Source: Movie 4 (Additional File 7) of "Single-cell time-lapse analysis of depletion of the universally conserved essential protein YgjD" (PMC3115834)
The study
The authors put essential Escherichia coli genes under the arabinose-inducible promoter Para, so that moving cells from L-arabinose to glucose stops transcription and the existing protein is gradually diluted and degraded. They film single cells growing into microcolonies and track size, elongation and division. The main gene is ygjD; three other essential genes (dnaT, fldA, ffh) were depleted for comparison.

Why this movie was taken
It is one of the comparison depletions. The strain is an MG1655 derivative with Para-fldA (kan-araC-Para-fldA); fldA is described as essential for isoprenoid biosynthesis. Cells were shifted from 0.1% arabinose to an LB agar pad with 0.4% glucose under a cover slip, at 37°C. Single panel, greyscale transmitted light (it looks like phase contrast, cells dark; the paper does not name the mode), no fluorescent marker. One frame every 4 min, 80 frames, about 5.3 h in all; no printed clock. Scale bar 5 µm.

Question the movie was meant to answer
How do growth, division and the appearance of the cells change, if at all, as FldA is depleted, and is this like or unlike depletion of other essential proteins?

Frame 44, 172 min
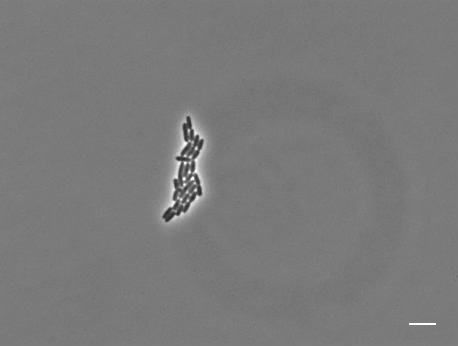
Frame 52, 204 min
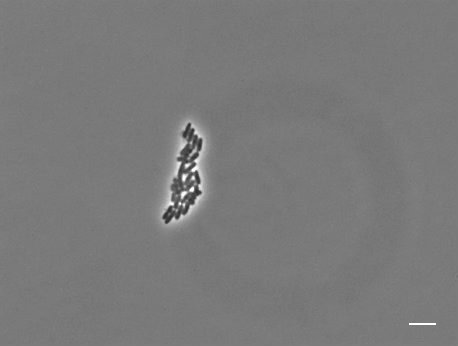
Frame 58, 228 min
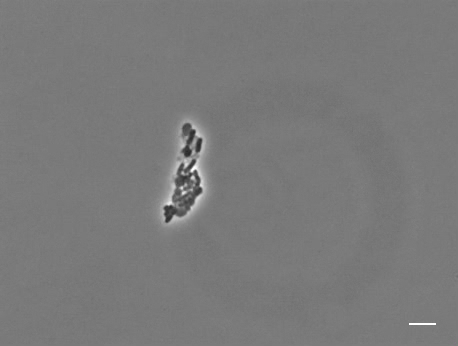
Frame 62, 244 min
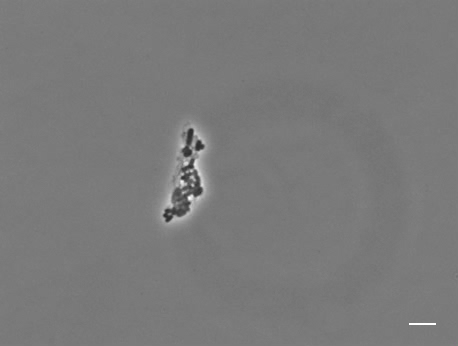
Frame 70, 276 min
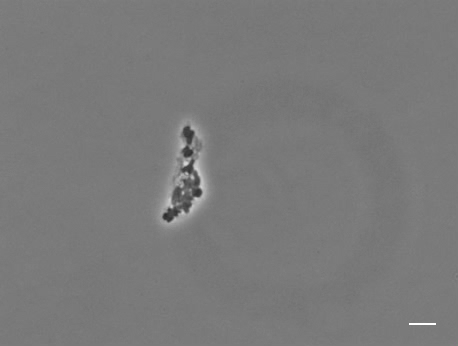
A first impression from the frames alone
Two distinct ways of losing shape in one clone: pale, smooth swelling and dark, compact, multi-lobed bodies. Frames: from 188 min cells on one flank become wide, smooth and grey, while from 200 min a rod on the other flank shortens into a dark lobed body. The tip rods become dark clover-like clusters by 216 min, and a first-tip rod becomes a dark three-lobed body by 236-240 min. The forms sit in different places, and the dark form often lasts longer. Inference: pale cells may have lost the wall broadly and taken up water. Dark lobed cells may have breached the wall at several separate points, such as poles and old or new septal sites, while keeping dense cytoplasm and low turgor. The split might follow division stage or lineage at failure. The notes record both forms but do not explain why one genotype gives both.

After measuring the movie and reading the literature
Dying FldA-starved bacteria swell pale or bulge dark
In one dying clone of E. coli, three edge bodies ballooned and looked pale while five turned into dark lobed bodies, but whether these are two separate ways of dying or two ends of one graded wall failure cannot be told from this single movie.

What cannot be tested comes first. This is one unlabelled movie of one FldA-depleted microcolony. Lineage, division stage, wall breach sites, turgor and density were not measured, so the cause of the two appearances stays open.

Both appearances are there. I followed eight bodies, chosen by eye: three pale and five dark. Rods on the left flank widen and fade from 188 min and vanish at 220 min. A tip rod becomes a grey 2 µm ball by 228 min and a ghost by 232 min. Nearby, one rod is three-lobed and dark from 236 min and empty at 256 min; another is lobed from 260 min and empty at 280 min. All three pale bodies and three of five dark ones emptied; the other two dark ones persisted late into the movie. At least two further rods became ghosts with no stage caught between.

Part of the contrast is optical: healthy edge rods are about 20 grey levels darker than interior ones, here and in controls. Four similarly wide edge bodies still span 51-57, 60-63, 72-80 and 80-85. That makes the pallor of two of them likely real, but four bodies cannot separate two classes from a gradient.

The first reader's details are mixed. The forms are not confined to different places. Dark bodies lasted longer in three of five cases, which may be multi-cell clumps; the two isolated ones lasted about 20 min, within the pale range of 8 to 40. The one clean lobed cell kept its area and integrated darkness, so no condensation was seen. The tip rod grew from 109 to 145 px, which does not fit slack, low-turgor collapse.

I favour one graded wall failure at about 50%. Several measurements resist it: the growing tip rod gained integrated darkness, the bottom sphere darkened before vanishing, and the right-flank body faded and darkened again. Two discrete routes and a mostly optical effect each remain at about 20%.

Neither form appears in the viewed frames of the Ffh, DnaT, YgjD or kanamycin movies.

The paper reports lysis and, in Figure S3A, division size only. Phase-dark bulging versus phase-pale lysis under isoprenoid or carrier-lipid block is known in B. subtilis, and differing lysis paths in one E. coli genotype under osmotic shock. What remains new is both looks side by side in one FldA-depleted E. coli clone.

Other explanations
1. Two discrete routes of failure (about 20%). For: at the edge, the two pale and two dark matched bodies do not overlap (72-85 against 51-63); 3 of 5 dark bodies outlasted every pale one; a dark body enlarged without fading strongly. Against: n = 4 matched, with a gap of only about 10 grey levels. Setting by lineage or division stage is untested; the pale tip ball and dark tip rod may be sisters (by eye, uncertain because the tip rearranges at f45), which would count against lineage alone.

2. Shade-off, overlap and thickness only (about 20%). For: edge-interior difference of about 20 levels in healthy cells, as large as much of the pale-dark contrast; the clover darkened as neighbours emptied; the bottom sphere darkened when its surroundings changed. Against: tip ball and bottom sphere were at the edge and still paler than similarly wide bodies.

3. Strict sequence rod, dark lobed, pale, ghost (about 5%). For: tip ball; a lower-right chain lobed at f51-53 and merged grey by f55-58. Against: two isolated dark bodies stayed dark to the last frame before ghosting.

4. First reader's 'several breaches, dense cytoplasm, low turgor' (about 5%). Several protrusions are seen. No rise in darkness in the one clean cell, and the tip rod kept enlarging, which does not fit low turgor but does not measure it.

5. Look of any dying cell. DnaT filaments empty without rounding or lobes; Ffh cells show dark inclusions and keep rod outlines. Not supported.

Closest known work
Nearest: PMC12041025 (passages opened). Bacillus subtilis with the isoprenoid pathway blocked (fosmidomycin, Dxs or IspD-F depletion) bulges but stays phase-dark; UppS depletion gives phase-pale lysis with little shape change; the authors treat the two as distinct mechanisms. Same: target pathway, dark bulging versus pale loss. Differs: species, and forms separated mainly by treatment; its 'pale' means lysed, while here pale swollen cells precede ghosts. Its two-mechanism view favours rival 1.

PMC3869158 (passages opened): E. coli lacking mechanosensitive channels; the path of lysis differs between cells, some leak GFP but stay phase-dark, others become ghosts. Differs: acute osmotic shock, no lobed bodies in passages read.

PMC8372035 (passages opened): beta-lactam bulging, swelling over minutes, lysis. Differs: drug, filaments.

PMC8835842 (passages opened): YdfD inhibits IspG, lysis, abnormal shape by SEM. No time-lapse in passages read.

PMC8510551 (passages opened): CRISPRi library; no fldA passage found. PMC4156419 (passages opened): ampicillin or honey spheroplasts.

Left as new: only that both looks occur side by side in one FldA-depleted E. coli microcolony, n = 1.

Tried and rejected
Drift or splices: shifts mostly under 0.7 px until the f71-72 jump. Shade-off: real and large; explains part, possibly most, of the contrast for interior bodies. Condensation of lobed cells: not found in the one clean cell. Spatial segregation: not upheld. My first draft rejected longer survival of dark bodies; recounting upholds it for 3 of 5, so that is corrected. It also said most cells of both kinds end as ghosts; the count is 3 of 3 pale and 3 of 5 dark. Also against a simple story: an opposite-tip cluster lost area in one step (141 to 111 px, f58-59) while staying dark; the tip ball's box lost about 15% of integrated darkness (5304 to 4515, f56-58), which fits either leakage or optical spreading. Not run: formal lineage, division timing, full census of fates. Integrated darkness in phase contrast is only a rough mass proxy.

